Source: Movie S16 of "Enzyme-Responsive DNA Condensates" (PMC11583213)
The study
The authors build cell-free, membrane-less droplets (condensates) from branched DNA nanostars carrying anchor strands, load them with fluorescent nucleic-acid substrates, and test how enzymes act on these.

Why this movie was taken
A condensate was patterned beforehand with two anchor-bound substrates: a 40 nt RNA (Atto 647, magenta; substrate of RNase H) in the outer shell and a 25 nt uracil-containing DNA (Atto 488, cyan; substrate of uracil-DNA glycosylase, UDG) in the core. An excess stopper strand captured unbound substrate. The condensate is exposed to UDG (150 U/mL in the matching epifluorescence experiment; not stated for this movie), at 30 °C. Time-lapse Oblique Plane Microscopy; the 3D views appear cut open. Apparent layout: magenta left, cyan middle, merge right. Printed clock 0 to 238 min, 120 frames, so about 2 min apart. Scale bar 10 µm.

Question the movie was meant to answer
How does each labelled substrate's signal behave, in space and time, after the enzyme is added?

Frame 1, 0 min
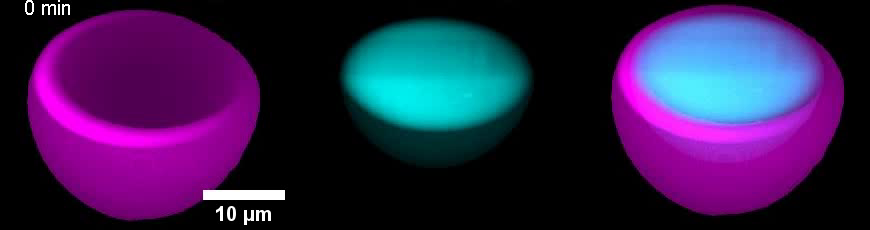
The system is a cell-free condensate: branched DNA nanostars bind through their arms to form a membrane-less, porous network, and anchor strands on the network hold labelled substrates by base pairing. Two substrates share this scaffold: a 40 nt RNA and a 25 nt uracil-containing DNA. In related DNA condensates, short strands diffuse inward first and longer ones follow, displacing them from the periphery by toehold exchange, until an excess stop strand freezes the pattern for hours (PMC9523701). The layout here probably arose the same way.

UDG must now diffuse through the mesh, including the RNA-occupied shell, to reach its target. It removes uracil bases without cutting the backbone. The resulting abasic sites should weaken pairing until the labelled DNA leaves its anchor and diffuses out. RNA is not a UDG substrate, so the shell serves as an internal control for specificity and droplet integrity, though not for bleaching of the core's different dye.

At 0 min the pattern is intact. The RNA forms a continuous shell around a weakly labelled interior, and the uracil-DNA fills a core roughly 23 µm across within a condensate of about 28 µm. The core's edge is soft, consistent with a diffusion-made boundary. Its uneven brightness across the cut face may be a rendering effect, so I see no clear sign of UDG action yet.

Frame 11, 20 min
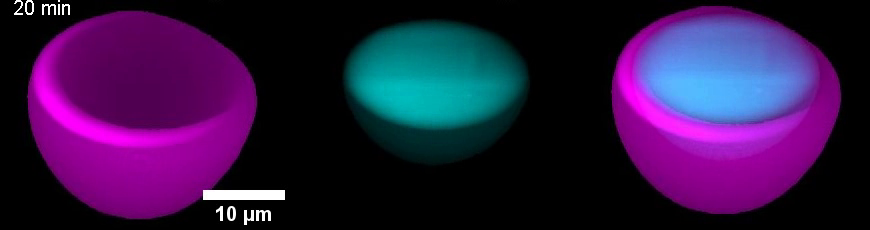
The condensate is beginning to lose uracil-DNA signal from its core while the RNA shell holds. The core dims steadily, with no obvious lag, by a little over a fifth in 20 min, and its outline draws in by only about 4%.

The dimming spans the whole cut face rather than advancing inward as a dark front. This fits UDG, a small enzyme, crossing the shell and spreading through the core faster than it converts substrate, so that base excision or strand release, not enzyme entry, sets the pace. In a companion recording of a condensate loaded throughout with one strand and apparently also given UDG, centre and edge likewise fade together while signal rises in the surrounding solution, as release predicts.

The steady RNA shell argues against general loss of anchors or scaffold. Bleaching of the core dye is also unlikely to explain the fall: in the companion recording with RNase H alone, displayed the same way, the core kept its brightness within about 3% over 120 volumes. That comparison assumes similar illumination in both.

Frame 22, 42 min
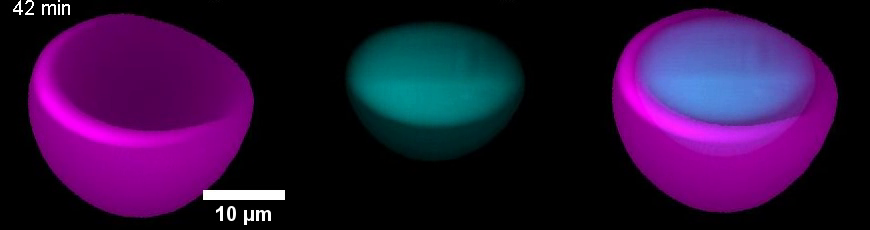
The core keeps losing uracil-DNA signal at a similar, unhurried pace, dropping by roughly another quarter since 20 min with no burst or pause, to just under 60% of its start. The loss still spans the cut face without a dark front, which fits UDG already spread through the mesh, with base excision or strand release setting the pace.

The core's outline narrows by only about 4%. Uniform dimming of a soft-edged core also pulls its visible edge inward, so this retreat need not mean that the outer core is emptied first.

The RNA shell persists, although one flank flattens obliquely and the rim dims slightly, most on that thin flank. The condensate is now about 3% narrower than at the start. Drift or a small tilt is more likely than RNA loss, because genuine RNA loss is rapid and obvious in the companion recording with RNase H, where the rim falls to half within about 8 min. RNA does not noticeably brighten the interior either. If UDG is freeing core anchors, shell RNA is not visibly moving onto them, probably because it stays paired and the stopper captures strays. Freed uracil-DNA does not build up visibly in the shell, so released strands probably leave quickly.

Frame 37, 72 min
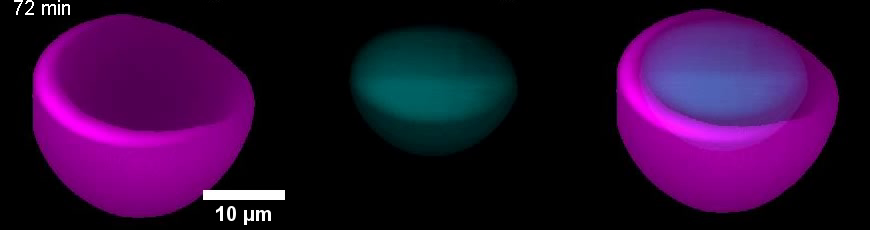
The core keeps losing uracil-DNA signal, by roughly another third over 30 min, leaving about 40% of its starting brightness; it passed half at around 52 min. Each interval has removed a similar fraction of what remained, somewhat over 1% per minute if display brightness is roughly linear. Such first-order-like decay fits unsaturated UDG or independent strand release.

If each strand had to accumulate several abasic sites before leaving, a lag and then acceleration would be expected. One abasic site appears to destabilize a 21-bp duplex less than shorter ones (PMC13312440), so such a requirement is plausible for a 25 nt strand, but no lag is evident unless it preceded clock zero.

The core narrows from about 22 to 20.5 µm, widening the dim zone beneath the shell. Uniform fading of a core with soft edges accounts for a retreat of this size, so preferential emptying of outer anchors is not needed. RNA does not visibly fill this zone. The shell stays bright; its newly flattened second flank is probably cropping as the condensate drifts, not erosion.

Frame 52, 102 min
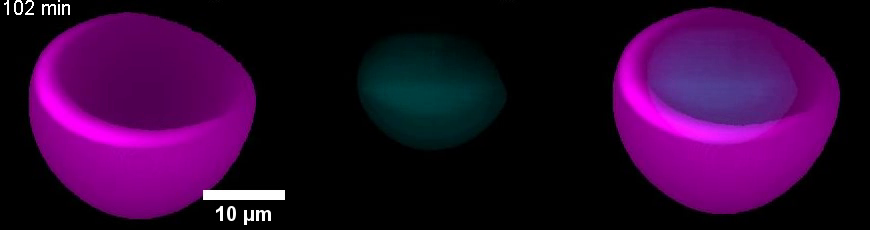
The core continues to lose uracil-DNA signal without a pause, another 35–40% over 30 min, leaving roughly a quarter of its starting brightness. This is slightly faster, as a fraction, than the previous interval. Slowly accumulating abasic damage could speed release, but a display floor exaggerates fractional losses at low signal, and a constant rate of about 1.1% per minute above such a floor describes the decay well so far. I therefore see no evidence that UDG action is accelerating.

The core narrows from about 20.5 to 18.5 µm while its centre dims too, as expected if soft, dim edges fall below the display floor during a general loss. UDG is therefore probably still working throughout the mesh.

The RNA shell stays bright and does not visibly expand into the vacated zone, even with most uracil-DNA signal gone, so its strands appear stably held. Its front rim has regained most of the brightness it had lost and the flank flattened by 72 min has rounded out, supporting drift and cropping rather than RNA loss.

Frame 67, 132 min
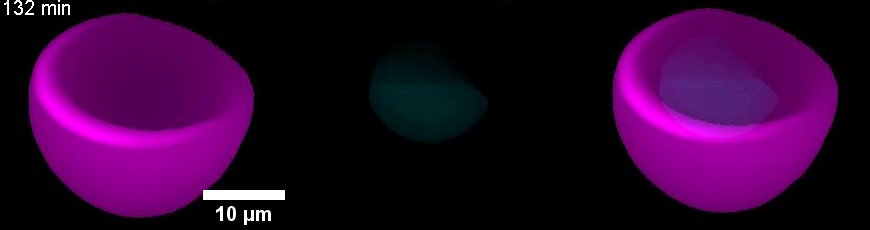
The core is still losing uracil-DNA signal, down by roughly another third over 30 min to about 15% of its starting brightness. Its fractional loss is close to that of the last interval, so release is neither stalling nor clearly accelerating.

The visible core now narrows faster, from about 18.5 to 15 µm, and lopsidedly, with one flank flattening obliquely. That flank carried less signal from the start, so it has probably dropped below the display floor first; it also disappears a little sooner than one uniform rate would predict, so locally faster UDG action is possible but not required. A soft-edged core fading throughout would also appear to shrink faster as its peak nears that floor. The remaining glow looks more even, but signals near the floor flatten anyway, so this does not reveal where UDG is acting.

The RNA shell keeps its brightness and outline, without obvious spread into the emptied zone. The scaffold and its RNA-bearing anchors therefore look intact.

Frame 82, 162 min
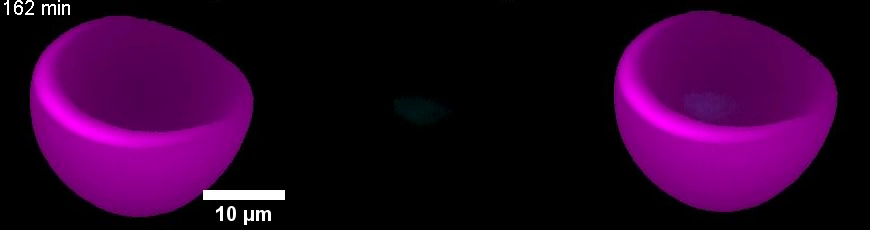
The core has now lost nearly all of its displayable uracil-DNA signal, leaving a faint patch. Its visible width falls from about 15 to 7 µm in 30 min, with the flank already dimmest at 132 min disappearing first. The remnant fades too, to under a tenth of the starting brightness.

This collapse need not mean faster UDG chemistry: when a shallow signal profile sinks below the display floor, a large area vanishes at once. The last signal lies off-centre, which does not suit a symmetric inward front; uneven starting load, detection or enzyme access from one side could explain it.

The RNA shell stays bright, with only a slight dimming of the rim and flattening of one flank, probably drift and cropping again. RNA does not visibly enter the emptied core, so shell strands remain largely held even beside anchors that, if UDG caused the loss, are now mostly vacant.

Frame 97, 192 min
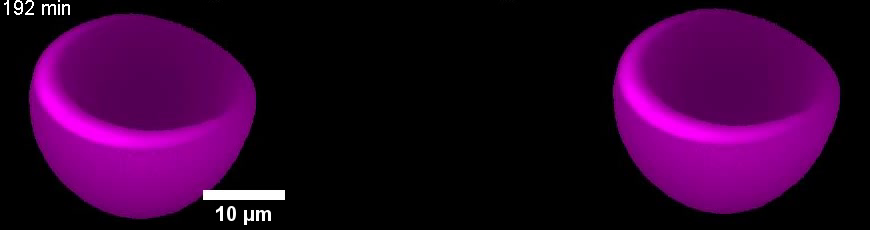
The core has no displayable uracil-DNA left: the faint remnant vanishes within 6 min of 162 min and does not return. At the earlier pace of somewhat over 1% per minute, 6 min would remove less than a tenth of what remained, so this is probably the last signal dropping below the display floor rather than a final burst of UDG activity. Some labelled strands could persist unseen, so my late brightness fractions, measured above that floor, probably overstate the true loss.

The condensate now shows only its RNA shell, still bright around a dim interior, with an outline that changes by only about 2% and a flattened flank that rounds out again. The rim also regains the slight brightness it had lost. The shell's scaffold and RNA-bearing anchors therefore outlast the core signal. RNA still does not visibly fill the core. This selective loss is what UDG should produce. Bleaching of the core dye is an unlikely alternative, since that dye held steady through as many volumes in the companion RNase H recording, although the illumination there may have differed.

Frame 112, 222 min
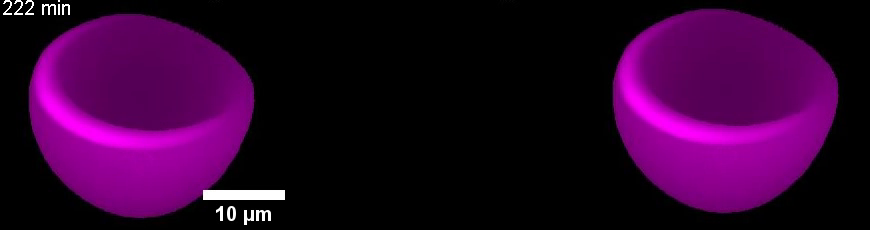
The condensate changes little over these 30 min: it stays a bright RNA shell around a dim interior, its outline shifts by only about 1%, and no uracil-DNA signal returns to the core. Loss of the core substrate therefore looks effectively irreversible on this timescale. That fits strands damaged by UDG, diluted outside or captured by the stopper.

The persisting shell shows that its RNA is not being appreciably degraded or released, and the nanostar scaffold holds its shape. This is expected, since UDG does not act on RNA and the scaffold should lack uracil.

The interior's RNA signal creeps up by one or two per cent of the shell's brightness, least certainly interpretable at its dim centre, where the display floor sits. A slow leak of RNA onto vacated core anchors could do this, but so could a small rise in background, and either way most RNA stays in the shell.

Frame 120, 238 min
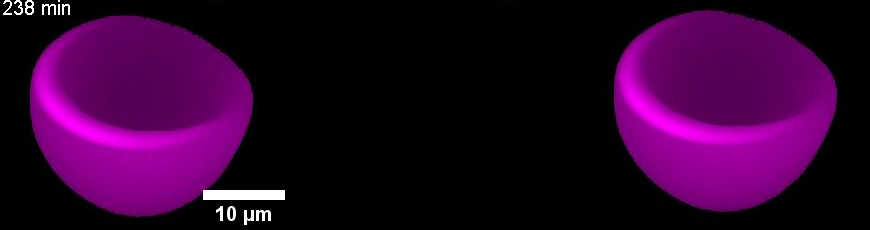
The condensate ends the recording essentially unchanged: an RNA-bearing shell about 27 µm across around a dim interior, with no uracil-DNA signal returning to the core. Its outline narrows by only about 1%, and a slightly straighter flank is no larger than the earlier reversible flattenings. The nanostar scaffold has therefore kept almost its starting size of about 28 µm, so the core did not lose its signal because the droplet dissolved.

Over the whole movie, one substrate signal faded over roughly 170 min while its neighbour on the same scaffold persisted. This is the selectivity expected of UDG, which removes uracil bases from DNA, probably destabilising the labelled strand's pairing with its anchor, but does not act on RNA. The companion condensate given only RNase H shows the converse, losing its shell RNA while its core signal stays steady, so the core dye need not fade under such imaging and the two enzymes act separately.

The shell's rim rises and falls by several per cent with the condensate's apparent width, without a lasting trend, so a large RNA loss is excluded but a modest one is not. The interior's RNA signal ends slightly above its starting level, by about 3% of the shell's brightness, so a little RNA may have moved inward.

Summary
The system is a cell-free, membrane-less condensate. DNA nanostars pair through their arms into a porous network, and anchor strands hold labelled substrates by base pairing. At 0 min the uracil-DNA fills a core about 23 µm across inside an RNA shell, in a condensate of about 28 µm. UDG should diffuse through this mesh and excise uracil, leaving abasic sites that probably weaken pairing until labelled strands leave. The core signal falls without an obvious lag: just under 60% remains at 42 min, half at about 52 min, about 40% at 72 min, a quarter at 102 min and about 15% at 132 min. It fades across the whole cut face while its visible edge draws in. A faint, off-centre remnant at 162 min vanishes by about 168 min, probably by sinking below the display floor, and does not return by 238 min. The RNA shell persists with only small, largely reversible changes in outline and rim brightness, and the condensate keeps nearly its starting size, so the scaffold survives. Strand release is inferred rather than seen, but bleaching is unlikely: in the companion recording with RNase H alone, the core signal stayed within about 3% over as many volumes.

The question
The uracil-DNA signal in the core declines progressively, dimming throughout as its visible boundary shrinks, and is gone from the display by about 168 min. The RNA signal stays in the outer shell, with little lasting change in brightness or extent. The frames at 0, 42 and 132 min show the core's decline; those at 192 and 238 min show the shell remaining alone. The movie clearly answers how each signal behaves in broad terms. Read beside the RNase H recording, where the shell is lost and the core stays, it supports selective UDG action on the core. The comparison assumes similar illumination, and display limits could hide residual uracil-DNA or modest RNA loss.

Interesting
First, the core loses a roughly constant fraction of its signal, somewhat over 1% per minute, without an obvious lag. One rate-limiting step, either excision or release, could explain this. A companion condensate loaded throughout and apparently given UDG loses half its signal in about 2.5 min, with centre and edge together. The slower loss here could reflect enzyme dose, a shell that slows entry, or the excess stopper. Confidence in the decay is moderate, in its cause low. Vary the UDG dose, shell thickness and stopper separately, include inactive UDG, and measure strands released into solution.

Second, RNA does not obviously fill the fading core, although the interior's RNA signal rises late by about 3% of the shell's brightness. Shell strands may stay stably paired while a few leak inward, or background may rise. I am fairly sure that no large redistribution occurs, but not why. Probe free anchors with a third labelled strand, follow the interior for longer, and vary the stopper.

Third, the core fades lopsidedly, with one flank lost first by 132 min and the remnant off-centre. That flank was fainter from the start, and uniform fading above a display floor reproduces the core's width until about 100 min, so uneven loading or detection probably explains much of this; uneven UDG access could add to it. Confidence is low. Compare raw volumes from many condensates, change the viewing orientation, and track labelled UDG.

